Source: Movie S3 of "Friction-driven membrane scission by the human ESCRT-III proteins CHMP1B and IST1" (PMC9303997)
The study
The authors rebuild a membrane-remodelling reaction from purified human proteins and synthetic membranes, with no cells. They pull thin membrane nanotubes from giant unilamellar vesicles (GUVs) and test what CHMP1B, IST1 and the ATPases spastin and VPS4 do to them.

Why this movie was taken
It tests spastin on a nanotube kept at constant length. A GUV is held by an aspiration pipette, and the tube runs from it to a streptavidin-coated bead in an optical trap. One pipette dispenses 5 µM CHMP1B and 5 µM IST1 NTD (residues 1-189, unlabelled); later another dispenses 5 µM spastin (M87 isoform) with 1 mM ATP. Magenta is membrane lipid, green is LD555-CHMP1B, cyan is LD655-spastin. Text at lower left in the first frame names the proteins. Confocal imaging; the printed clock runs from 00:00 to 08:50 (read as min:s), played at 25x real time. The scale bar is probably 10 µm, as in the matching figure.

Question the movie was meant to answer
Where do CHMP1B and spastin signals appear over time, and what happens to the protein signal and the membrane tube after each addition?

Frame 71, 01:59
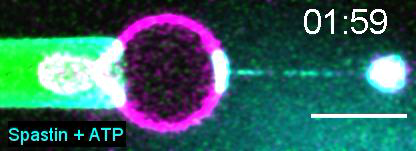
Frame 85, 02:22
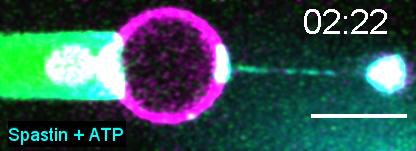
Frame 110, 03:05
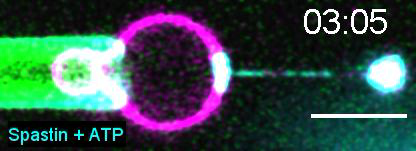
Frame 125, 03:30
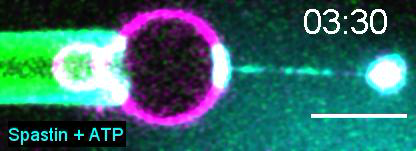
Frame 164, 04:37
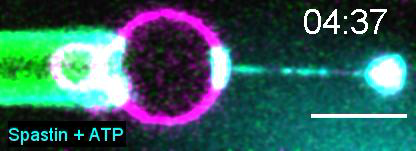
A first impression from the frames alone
Spastin-loaded mid-tube stretch creeps toward the vesicle, then stops, at fixed tube length. Seen: the bead-facing end of the mid-tube stretch moves about 1.1 µm toward the vesicle between about 02:00 and 06:30, then stays put although soluble spastin is high. The vesicle-bead distance does not change, and the vesicle-facing edge of the same stretch moves much less, so pipette drift does not explain it. CHMP1B signal does not clearly fall. Inference: the coat may compact, slide on fluid membrane, ride a slow lipid flow, or lose subunits from one end while the rest brightens. A stop during a fresh spastin wave argues against a simple dependence on spastin dose.

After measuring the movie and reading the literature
Protein-coated tube segments drift toward the vesicle
On the single membrane tube available, held at fixed length, the pattern of ESCRT coat carrying spastin shifted about 1 micrometre from the bead toward the vesicle over about four minutes and then nearly stopped; the cause is untested, and nothing shows that spastin drives it.

This rests on one tube, the only one of the paper's four spastin tubes published as a movie. Tests that would show cause (no spastin, no ATP, lipid bleach marks, trap force) cannot be run here.

The tube carries a broken ESCRT-III coat: a stretch by the vesicle, a gap, a longer mid-tube stretch with two dark notches, a second bare gap, and, later, a coated patch emerging from the bead. Spastin arrives at about 00:57 and labels the coat.

The reported movement is real. In a straightened, background-subtracted kymograph, the bead-facing end of the mid stretch moves 9.6 px (about 1.0 µm if the bar is 10 µm) toward the vesicle between about 02:00 and 05:50, while vesicle and bead edges stay within a few pixels. Threshold-free cross-correlation agrees.

The first reading was too narrow. All 6 of 6 landmarks shift the same way: the notches by 8.9 and 9.3 px, the bead patch by 10.9, falling to 5.5 and 3.7 px toward the vesicle. So the pattern is mostly displaced, with some shortening (49.4 to 45.5 px), not eroded from one end. De-mixed CHMP1B does not fall during this period.

The stop is also less telling than claimed. The bead patch halts at about 04:56, before the large spastin wave; the mid stretch slows as the wave begins, when saturation blurs edges. Velocity shows no relation to soluble spastin (p 0.28-0.55, 15 steps), a weak test.

Inferred, at about 0.4: passive carriage on a slow net membrane movement from bead to vesicle. For it: the shared direction across bare tube, and one event at the end in which pushing the vesicle 24 px carries the mid stretch about 16 px. Against it: bead patch and mid stretch move out of step (-8.0 versus -3.4 px, then 0 versus -2.3), so a simple conveyor is not supported; the lipid signal shows no movement, in a noisy test; membrane on the bead shrinks mostly too early, and possibly through focus. Growth of coat from the bead, pipette flow, and spastin-driven compaction stay open.

The source paper reports colocalisation without uncoating or severing, with one snapshot; Figs. 1-3 and 5 show no such movement. The nearest work opened is on endophilin scaffolds that move with a displaced vesicle. What is left as new is the slow shift at fixed length, in one tube: a real, unreported, modest finding whose cause is untested.

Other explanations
1) Coat emerging from the bead reservoir and growing or pushing, 0.18. For: bead patch advances 10.9 px in its own rhythm, -8.0 while the mid stretch moves -3.4. Against: bare gap between them; mid stretch moves on after the patch stops. Patch growth and mid-stretch movement may be two separate processes.
2) Drag or tension change from the dispensing pipette, 0.17. For: spastin comes from lower right, creep begins 30-60 s after it arrives. Against: step velocity does not track background spastin (Spearman 0.17 and 0.30, p 0.55 and 0.28, 15 steps), though concentration is not flow speed.
3) Coat compaction or sliding caused by spastin, 0.12. For: mid stretch shortens about 4 px and notches fill as spastin accumulates. Against: internal notches shift nearly as far as the end; same velocity test negative; no ATP-free or spastin-free control.
4) Loss of subunits from the bead-facing end, 0.04. Against: notches move too; CHMP1B does not fall.
5) Drift, focus, tilt or display effect, 0.09. Against: vesicle and bead edges steady; a 2 µm height change of the bead alters projected length by only about 1% (estimate); notches and cross-correlation agree. Saturation affects the stop.

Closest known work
Nearest: PMC5576516 (opened in passages): an endophilin scaffold on a partly coated tube moved with the displaced vesicle away from the fixed bead. Same: a coat moves as a unit relative to the bead. Differs: BAR protein, vesicle deliberately moved, no ATPase. Left as new: slow shift of a CHMP1B-IST1-spastin coat with vesicle and bead still, in one tube.
PMC12778047 (opened in passages): review; tension differences drive membrane flow and a scaffold must be anchored, or move more slowly than the tube tip, to obstruct it.
PMC9303997 (opened): the source; movement not described.
PMC7260177 (opened in passages): human ESCRT-III on pulled tubes; no slow translation in the passages read.
Seven searches found no spastin or ESCRT coat sliding on a fixed-length tube. Schöneberg 2018 was seen only as a reference and not opened.

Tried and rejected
A first kymograph with the tube row set by peak intensity jumped onto the scale bar; replaced by a fitted line. Cross-correlation of sub-pieces fails after frame 210 for two pieces, and pre-spastin matching fails for the bead-side piece; not used. Bootstrap error of the vesicle edge in a check (4-6 px) is inflated by row choice; medians in checks are used. Pre-spastin creep cannot be judged: 57 s, with a 4 px vesicle shift and poor correlation. Bead-patch edge after frame 256 is unusable (debris). Dependence of velocity on soluble spastin: not supported. Simple uniform conveyor: not supported, because the bead patch and mid stretch move out of step. Lipid marker correlation: no movement seen on the whole tube, r 0.31-0.37; gaps too noisy. De-mixed CHMP1B falls at spastin arrival (near stretch 3043 to 1166), but colour separation from a merged movie is not reliable enough to call loss. S2 gives no constant-length control.

